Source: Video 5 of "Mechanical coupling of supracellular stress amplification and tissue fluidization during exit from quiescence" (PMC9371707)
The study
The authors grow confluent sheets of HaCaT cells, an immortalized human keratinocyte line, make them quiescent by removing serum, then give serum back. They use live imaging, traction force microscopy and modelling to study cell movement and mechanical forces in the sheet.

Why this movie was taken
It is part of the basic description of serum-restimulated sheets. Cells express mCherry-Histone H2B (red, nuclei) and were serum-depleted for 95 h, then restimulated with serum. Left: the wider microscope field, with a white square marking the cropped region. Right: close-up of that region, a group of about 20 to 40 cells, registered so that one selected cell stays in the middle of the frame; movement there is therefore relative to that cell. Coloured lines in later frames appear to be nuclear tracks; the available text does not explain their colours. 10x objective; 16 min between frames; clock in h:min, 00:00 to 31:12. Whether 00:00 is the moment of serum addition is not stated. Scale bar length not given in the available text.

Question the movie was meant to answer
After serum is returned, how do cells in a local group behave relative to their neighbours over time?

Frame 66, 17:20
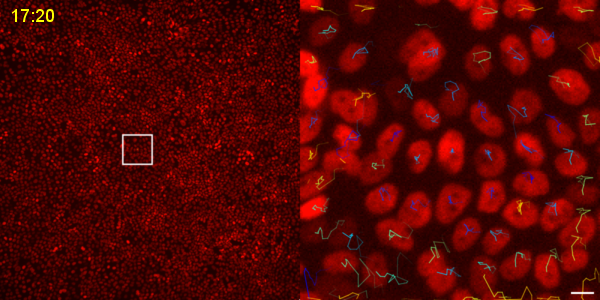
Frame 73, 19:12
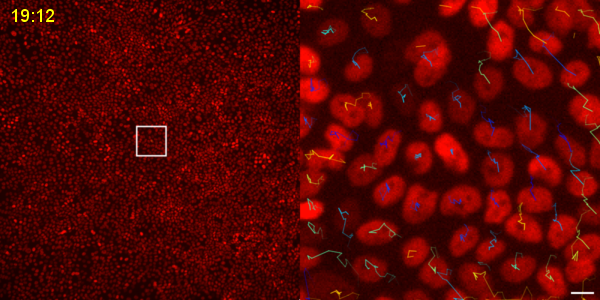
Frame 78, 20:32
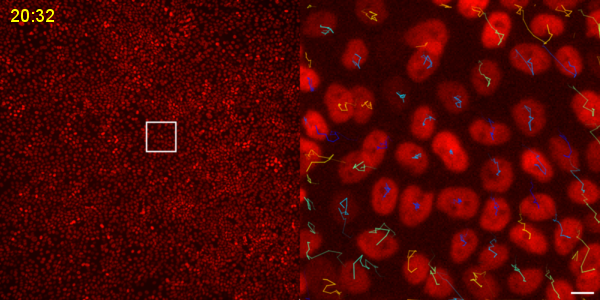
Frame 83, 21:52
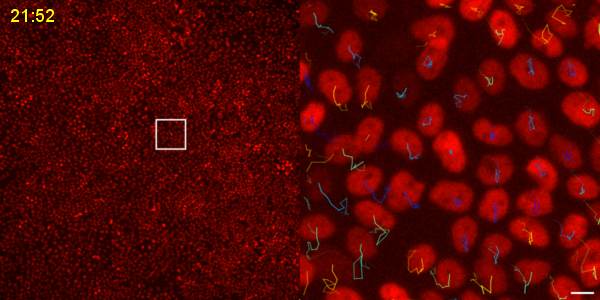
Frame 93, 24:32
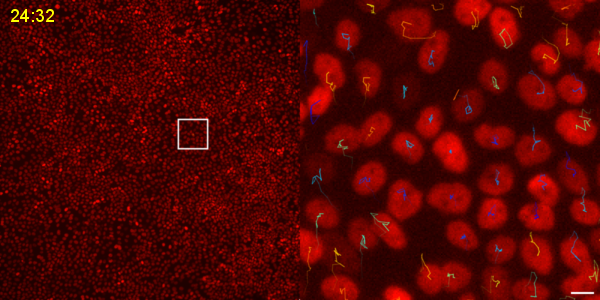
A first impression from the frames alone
Two successive heading changes pass from leading cells to trailing cells. Seen in frames and notes: cells ahead bend downward before the followed cell and the cells behind it. An upward bend later appears in the same front-to-rear order, and the local patch shears clockwise, then counterclockwise, as each bend crosses it. The background mentions no travelling change of direction in an already flowing sheet. Established knowledge: ERK and tension waves can reorient cells in other epithelia. Inference: a polarity or tension change may be relayed rearward. The alternative is that the cells pass through a steady or slowly moving curved flow pattern, such as convergence on a shifting centre, which would give the same order without any signal. Two bends of opposite sense suggest a slow oscillation, but two are too few to establish one.

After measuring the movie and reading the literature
Turns travel backward through a migrating skin-cell sheet
In one filmed sheet of skin cells already moving together, two successive changes of direction swept from the cells in front toward the cells behind, against the flow, at about 90 micrometres per hour in the dish; what causes this was not tested.

Two tests come first because they are missing: nothing here measures force, polarity or ERK during the turns, and no second movie shows the same plane front (0 of 3). The cause is therefore untested, and the finding rests on one field of one sheet.

Once a quiescent keratinocyte sheet has been woken by serum, it streams as one body. Do later bends in that stream pass from leading to trailing cells, or do cells merely round a fixed corner? I measured the whole field by image correlation, which reproduces the path of the followed cell. The sheet first heads right and up. Cells on the right, the leading side, flatten their course at about frame 56; the same change reaches the left at about frame 96, having crossed 484 of 484 grid points. The front moves against the flow, at 92 µm/h in the dish (84-102) and 117 µm/h relative to the cells. An upward bend follows from the right at about frame 95 and has crossed 235 of 484 points when the movie ends, at 94 µm/h (77-120). So 2 of 2 bends go upstream. The close-up shows clockwise, then counter-clockwise shear, although it disagrees in sign with the wide field at three sampled times.

A map fixed in the dish explains 11% of heading variance, one carried with the cells 11%, uniform turning 16%, a freely moving convergence point 16%, and an upstream-travelling pattern 83-86%. The conditions that would have refuted the first reader are not met. In the first bend the deformation is mainly sideways velocity varying along the flow. The second is tilted and also compressive, so a nearby contraction centre may contribute.

A relay, in which cells pulled sideways by those ahead re-aim themselves, is my preferred inference, at about even odds. Speed is steady through the second bend but falls 17% during the first. A pattern imposed from outside this 1.3 mm field is not excluded. Barely one cycle is seen.

In another restimulated well, a central swirl spreads heading changes outward, upstream, in 7 of 8 sectors, against 4 of 8 for a simulated moving sink; the fits are weak.

The source paper uses this movie only to show limited neighbour exchange; Fig. 1 shows no heading over time, and Fig. 2-5 and supplementary figures were not opened. The nearest paper, from the same laboratory, describes wavy velocity fields as memories of vortices. Backward waves behind free edges are known. What remains new is the upstream travel of sideways turns within an edge-free field, not found in searches limited to open papers.

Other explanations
(1) Fixed curved flow in the dish. Predicts bends that stay put; R2 0.11, and the front moves at 92 µm/h. <0.02.

(2) Pattern carried by cells. Predicts c=+2.1 px/frame; R2 0.11. <0.02.

(3) Single shifting convergence point. For: whole wells converge (sm01, Fig. 1C). Against: R2 0.16 even with a free point per frame, fitted points run to infinity, and the field diverges along the flow in the first bend. 0.03 as sole cause. A contraction centre at upper right may shape the second bend (du/dx -0.007, tilt), not excluded.

(4) Drift, plate rotation or registration. Drift is uniform; rotation needs du/dy = -dv/dx, but du/dy is about 0 in the first bend and about a third of it in the second. The wide panel is not registered. <0.02.

(5) Remnant vorticity bands from early vortices (2024 paper). Fits the wavy shape; memory alone does not give upstream motion. 0.3 as origin of the bands, compatible with the best explanation.

(6) Moving pattern imposed from outside the field, no local relay. Not excluded, 0.35.

(7) Cell-autonomous turning with a phase gradient. Not excluded, 0.1.

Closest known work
NEAREST, PMC11023523 (opened, passages; same laboratory, 2024). Same: serum-activated HaCaT sheets, wavy sinusoidal velocity fields and persistent vorticity bands after polar order, late reversal in wells through vortex-antivortex pairs, model with turning toward velocity. Differs: in the passages read the waves are a snapshot called memories of vortices, with no direction or speed of travel; reversal goes through defects. Its figures and movies were not viewed and may show travel. Left as new: the measured upstream travel of the bends.

PMC5990758 (opened). Same: velocity waves run backward against migration; strain-polarity model. Differs: strips with a free front, speed along the flow; the transverse component is explicitly not considered.

PMC4109844 (opened). Same: backward wave of directionality. Differs: wound edge, HGF/SF, a rise in directedness rather than a turn to one side.

PMC6131553 (opened). Same cells; its waves are integrin alignment patterns.

PMC4753493 (abstract only): travelling waves in a model actomyosin layer.

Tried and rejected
First lab kymograph was wrong through an array-indexing error; redone in a check. Density: peak counts change about 5%, too coarse at about 3.4 px nuclear spacing to test the predicted thinning and crowding. Local regression of c in sm05 gives the same sign but a slower front and poor fit early. sm01 deviation from a fixed centre is confounded by a moving centre, so a moving-sink simulation was run. sm06 PIV has bad vectors at the lower edge and too short a record. Withdrawn on re-check: the claim that cells hardly change speed in both bends. Oscillation is not claimed.

